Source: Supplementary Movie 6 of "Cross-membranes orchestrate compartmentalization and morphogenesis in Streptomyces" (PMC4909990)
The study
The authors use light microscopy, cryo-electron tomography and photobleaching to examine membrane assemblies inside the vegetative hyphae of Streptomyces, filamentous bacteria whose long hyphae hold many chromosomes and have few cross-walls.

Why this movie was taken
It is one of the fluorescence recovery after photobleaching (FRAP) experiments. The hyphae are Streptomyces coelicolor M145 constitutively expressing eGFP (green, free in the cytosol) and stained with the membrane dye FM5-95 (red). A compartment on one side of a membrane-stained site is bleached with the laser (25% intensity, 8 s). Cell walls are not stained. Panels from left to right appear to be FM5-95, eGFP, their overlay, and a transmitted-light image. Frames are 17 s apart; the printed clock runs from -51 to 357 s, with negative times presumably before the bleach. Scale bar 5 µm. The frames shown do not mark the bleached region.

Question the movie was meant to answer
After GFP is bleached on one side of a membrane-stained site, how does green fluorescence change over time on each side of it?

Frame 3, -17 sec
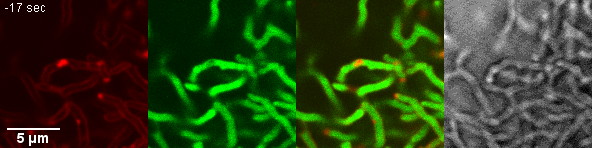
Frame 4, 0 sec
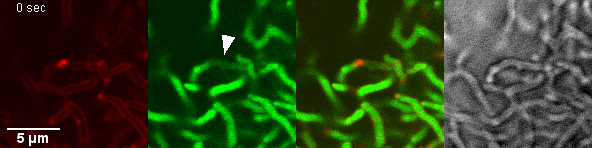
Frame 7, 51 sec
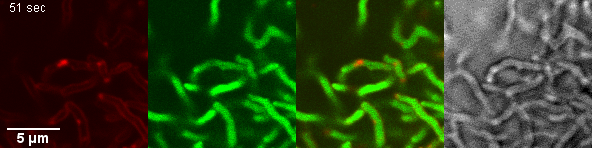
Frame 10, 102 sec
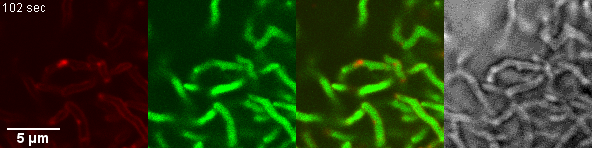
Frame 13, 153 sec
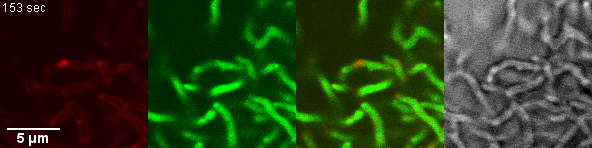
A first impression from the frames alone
EGFP equilibrates across the membrane-rich site over tens of seconds, as if through a very narrow passage. The bleached stretch starts well below the limb beyond the patch, brightens by 17 s and nears its plateau by about 102-119 s, while the limb dims early. The notes' time constant near 50 s is far slower than GFP mixing in open bacterial cytoplasm over a few micrometres. The stretch fills at a similar rate along its length, which points to a bottleneck at its boundary. If all eGFP came through the patch, the open path would be about 0.1-1% of the cross-section. That suggests fine pores, a winding channel or a perforated cross-wall: an intermediate state between open hypha and sealed septum. Only about half the gain is matched by visible loss, so the route is not proven.

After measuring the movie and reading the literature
GFP refills slowly past a membrane plug
In one Streptomyces filament a bleached stretch regained green fluorescence over about a minute while the far side of a membrane clump dimmed, which fits a narrow leak, but that leak seems to supply only about a third of the returning light.

Three tests that would settle this finding cannot be run on these movies: a bleach in patch-free hypha, faster imaging, and a wall label in this hypha. One that can be run came out against the simple reading. A leak at the patch alone describes the profiles no better than slow diffusion with no barrier (rms 0.171 and 0.177); adding entry from the far end halves the misfit to 0.091, and the far end is then the larger source. Limb loss agrees, covering only 19-38% of the corrected gain.

What is seen, in 1 of 1 hypha, is real. After the top of the arch is bleached, the limb beyond the membrane patch is 3.4 times brighter than the stretch; they match by 51-68 s. The early drop lies across the patch, the limb dims, and the right neighbour does not. Recovery takes 61-118 s depending on the control. 'Equilibrates' is too strong: the limb goes on falling to half the stretch, or 0.7 when membrane dye is used to allow for focus.

The display misleads. Each green frame carries a growing gain, up to 1.75, and bright pre-bleach pixels are saturated. Undoing the gain keeps the recovery: raw signal rises from 32 to 90.

Movie 8 site A supports a barrier at a membrane: its permeable edge stays in place without broadening while the step shrinks from 0.75 to 0.24, tau 69 s. Site B is not clean. Movie 7 shows a brief first rise, then none, so in-place eGFP recovery may add to the first 17 s; photoswitching is known in GFP and acts in seconds. An in-place rise fits the stretch best on its own but needs more than full recovery and fails the limb.

My best account is mixed: a slow leak in the patch region gives about a third of the returning light, with the far end or in-place recovery giving the rest. Mechanism is untested. With assumed diffusion and patch length the leak equals roughly 0.1-0.5% of the cross-section, which cannot choose between pores, channel or perforated wall.

The source paper plots this event in Fig. 6a and a second slow case in Supplementary Fig. 4B, draws constricting membranes in Fig. 2, and says permeable sites are probably not yet fully closed. A later paper found 9 nm junctions in S. albus septa and linked them to this GFP result. Only the rough rate, share and opening size are new.

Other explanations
1. Entry mainly from the far (right) end, 20-25% as the whole cause, likely as a contributor. For: a gradient rises toward the right end in frames 4-6; the far-end-only model fits the stretch better than the patch-only model (0.087 versus 0.143), and it matches the whole profile better with one reference (0.121 versus 0.207). This is the outcome the first reader said would refute the reading. Against: it leaves the limb's dimming unexplained (limb rms 0.14-0.22), the right neighbour does not dim, and that gradient partly is bleach edge and a crossing hypha.

2. In-place recovery of eGFP, 10% as main cause. For: best fit of the stretch alone (0.040), and Movie 7's bleached side also rises from 17 to 27 in the first frame. Against: needs amplitude 1.28-1.34, over 76-91 s, while GFP switching in PMC4169462 acts in seconds; Movie 7 does not keep rising.

3. Focus drift and display gain, about 5% as main cause. For: both are measured. Against: raw signal nearly triples while the stretch's red dye stays at 0.99-1.02 through frame 11.

4. Slow GFP in open cytoplasm, under 5%. It would need D near 0.06 µm2/s against 3-14 in E. coli. The decisive patch-free bleach is absent.

5. Laser damage to the membrane: raised by the authors, untestable here.

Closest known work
Nearest: PMC4909990, the source (opened): same event, plotted, with the 'not yet fully closed' reading. Left as new: only a rough rate, a patch share of about a third, and an inferred opening size.
PMC7541840 (opened): tomography of S. albus septa; 4 of 8 had 2-5 junctions with 9 nm lumen, linked by its authors to this GFP result. Same idea of narrow passages; differs in species, walled septa, no kinetics.
PMC4990651 (opened): cross-membranes and dye barriers in young S. coelicolor; no GFP exchange rate in the passages read.
PMC8748795 (opened by keyword): no FRAP passage matched.
PMC5210496 (abstract only): FRAP of small dyes through cyanobacterial septal junctions.
PMC3182251 (opened): GFP diffusion in E. coli.
PMC4169462 (opened): GFP photoswitching in FRAP.

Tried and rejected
Rounding-model fit of the gain gave no output; grey-level gaps were used. Scaling to saturated pre-bleach frames gave a false bump in the limb, replaced by frames 10-13. One bleach reference only: rejected, controls differ. Patch-only model: rejected as the full account. Late rise of the stretch above the limb as uphill flow: probably defocus, but the red-corrected ratio still ends at 0.7. Movie 8 site B for a time constant: value exceeds 1 and fit does not settle; its boundary labelled impermeable by the authors also shrinks, 0.66 to 0.15. Tests that cannot be run: patch-free bleach, sub-second imaging, wall label in this hypha.

